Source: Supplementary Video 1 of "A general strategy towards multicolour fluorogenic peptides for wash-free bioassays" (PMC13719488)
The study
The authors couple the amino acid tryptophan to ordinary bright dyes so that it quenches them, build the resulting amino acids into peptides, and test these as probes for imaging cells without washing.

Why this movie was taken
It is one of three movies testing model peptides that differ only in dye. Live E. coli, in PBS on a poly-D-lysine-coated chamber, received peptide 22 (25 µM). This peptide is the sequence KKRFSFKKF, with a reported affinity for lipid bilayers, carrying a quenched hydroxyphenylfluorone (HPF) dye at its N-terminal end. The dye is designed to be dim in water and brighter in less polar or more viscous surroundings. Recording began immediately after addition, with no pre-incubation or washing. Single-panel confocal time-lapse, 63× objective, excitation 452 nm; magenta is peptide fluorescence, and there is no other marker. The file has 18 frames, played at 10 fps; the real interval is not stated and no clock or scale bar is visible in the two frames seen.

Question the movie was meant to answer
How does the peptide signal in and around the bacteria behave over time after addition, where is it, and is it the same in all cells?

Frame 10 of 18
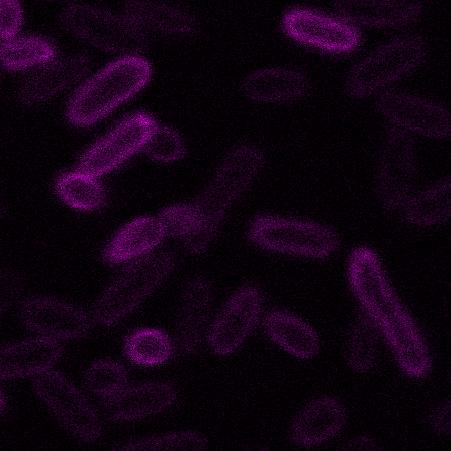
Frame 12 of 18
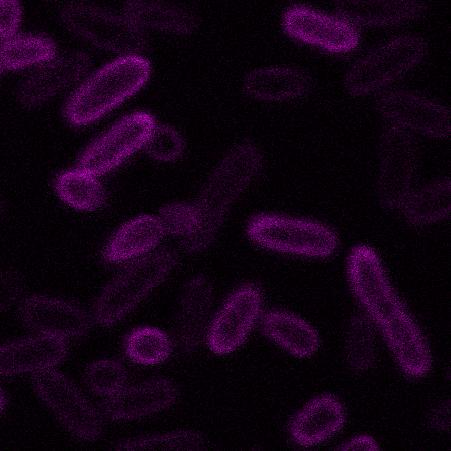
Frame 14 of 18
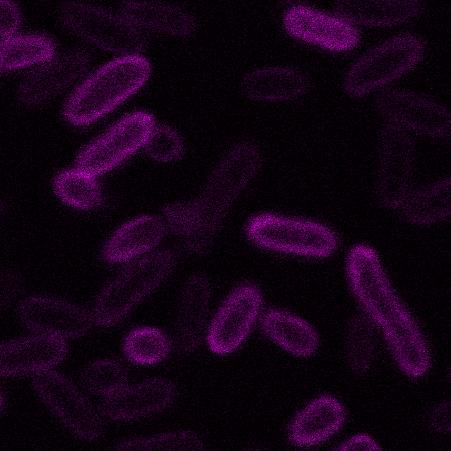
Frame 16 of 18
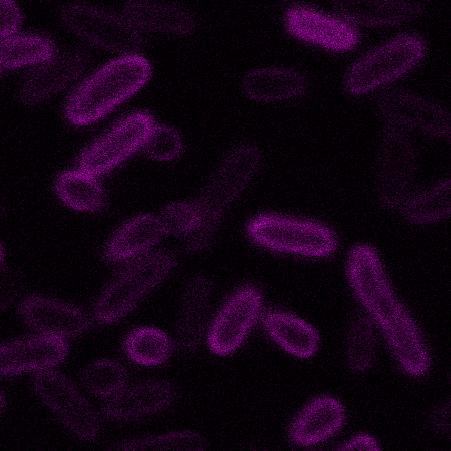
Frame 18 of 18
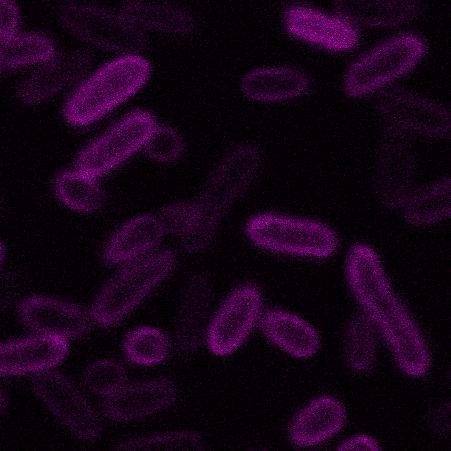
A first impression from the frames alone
Second step: two rim-labelled cells later fill across the body. Seen: the first flat rod loads its rim by frame 4 and keeps a dimmer interior, then its body brightens at about frame 14 and stays bright. The large rod loads its rim at frame 9, stays dark inside to about frame 16, then fills over frames 17–18. Outlines stay sharp and neighbours do not change in the same way. Inference: peptide may cross the inner membrane after a long delay, as a second event separate from outer-envelope loading. The two delays, about ten and eight frames, are of the same order, yet the end-to-end rods stay dark-centred for at least eleven frames after loading, so the delay is not fixed. Upper-envelope focus in each cell is not excluded.

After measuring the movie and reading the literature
Two bacteria fill inside after their rims light
In 2 of 13 peptide-lit E. coli cell segments measured, the edge lit first and the inside lit as a separate step 8 to 10 frames later, which fits delayed entry of the peptide but was not tested with any marker of the inner membrane.

No file here holds a z-stack, a permeability marker or a cytoplasmic marker, so entry across the inner membrane is inferred, not shown.

What is seen is a late second step in 2 of 13 lit cell segments, and in 2 of the 9 whose rims began loading by frame 10. In the flat rod near the top edge the centre holds at 53-62 grey levels for eight frames, jumps to 79 between frames 13 and 14, and climbs to 97. In the large rod the rim loads at frames 9-11, the centre stays near 42, then reaches 65 and 72 on frames 17-18. Nothing is saturated, no frames repeat and drift during the fill is small.

The best evidence is the shape of what is added. The first step adds a ring; the second fills the space inside the rim and adds almost nothing outside it. In a shell-plus-core fit the core rises from -5 to about 50 in one cell and from 10 to 42 in the other, while four other loaded rods stay at 12 or less. The fit is approximate and sometimes gives negative values.

Focus is the main worry. The flat rod shifts 1.3 px as it fills, and three other rods show a small shared wobble at frame 16. A shell viewed off its middle imitates the profile, but only if its brightness rises 1.5-2.4-fold at that moment; focus alone would dim the rim. The large rod does not move and carries the case. Dye already inside switching on cannot be told from new entry.

Repetition is weak. With the Si-rhodamine peptide, 4 of 7 late increments are flat or filled and 3 are ring-shaped; rim and body often rise together, and many cells saturate. With the rhodamine peptide, 0 of 6 cells show a clear second step, and its last-frame change, in all 18 cells, is defocus.

The paper reports envelope or cell-wall staining; its line profiles are mostly double-peaked, and the passages read mention no filling. Main Fig. 3b could not be opened. The nearest opened paper shows the same order for rhodamine-R9, with a leakage marker; LL-37 behaves similarly. What is left is the same order in two cells for another short cationic peptide: a new case of a known kind. It is a caution that this 'envelope' probe may also light some cell interiors.

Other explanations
1. Dye already inside becoming brighter, without new entry: about 0.12. Total-signal rise fits this too. Untested.
2. Focus or tilt shift: about 0.08. For: A moves 1.3 px at frame 14; the z-shift model fits the profile as well as added core (rms 3.11 v 3.23 in A; 3.47 v 3.26 in B); a small shared wobble is seen at frame 16. Against: the z-shift fit needs shell brightness to jump 69 to 167 (A) and 67 to 101 (B) at once; with constant dye, moving off mid-cell dims the rim, yet rims rose; B does not move; widths hold.
3. More envelope loading plus out-of-focus blur: about 0.05. Against: a scaled early profile fits badly (rms 14.8 A, 10.6 B) against 3.2 and 3.3 with added core; D and F reach rims of 91 and 79 without filling.
4. Light damage as the trigger: a rival for the cause only; no unexposed field, untested.
5. Display scaling, saturation, splicing: excluded for the main movie by unsaturated values and cell-specific timing.

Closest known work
Nearest: PMC11292251 (opened). Rhodamine-R9 on single E. coli: two rim maxima with plateau by about 50 s, then cytosol signal from about 175 s after calcein leakage, leakage onset differing between cells. Same order and same line-profile test; it has a leakage marker, this movie does not. Left as new: only the same order for KKRFSFKKF with an HPF dye, in two cells.
PMC5509375 (opened): Rh-LL-37 weakly coats all cells, then a brighter periplasmic band spreads from the septum; inner-membrane permeabilisation comes later. Same staging; different peptide.
PMC6298785 (opened): abrupt dye-LL37 translocation in 383 cells, timing spread over about 30 min. No rim stage in passages read.
PMC11774018 (opened): LL37 translocation used as death time.
PMC9352351 (abstract only): lactoferricin peptides cross the inner membrane in seconds. PMC3080975 (LL-37, 2011) unavailable.

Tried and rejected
- Cell A's first difference profile had a negative lobe from its own movement; after self-alignment the fill remained.
- Travelling front within the fill: none seen at this frame rate.
- Second step in the other lit segments: none in 11 of 11 (C, D, E1, E2, F, G, H, J, L, M, N), though H, J, L and M lit late and had little time to fill.
- Z-shift: not excluded by shape, disfavoured by brightness.
- Peptide 23 last-frame fill rejected as defocus.
- My first count of peptide 24 as a clear repeat was withdrawn: 3 of 7 increments are ring-shaped and no separate bright-rim step is seen.

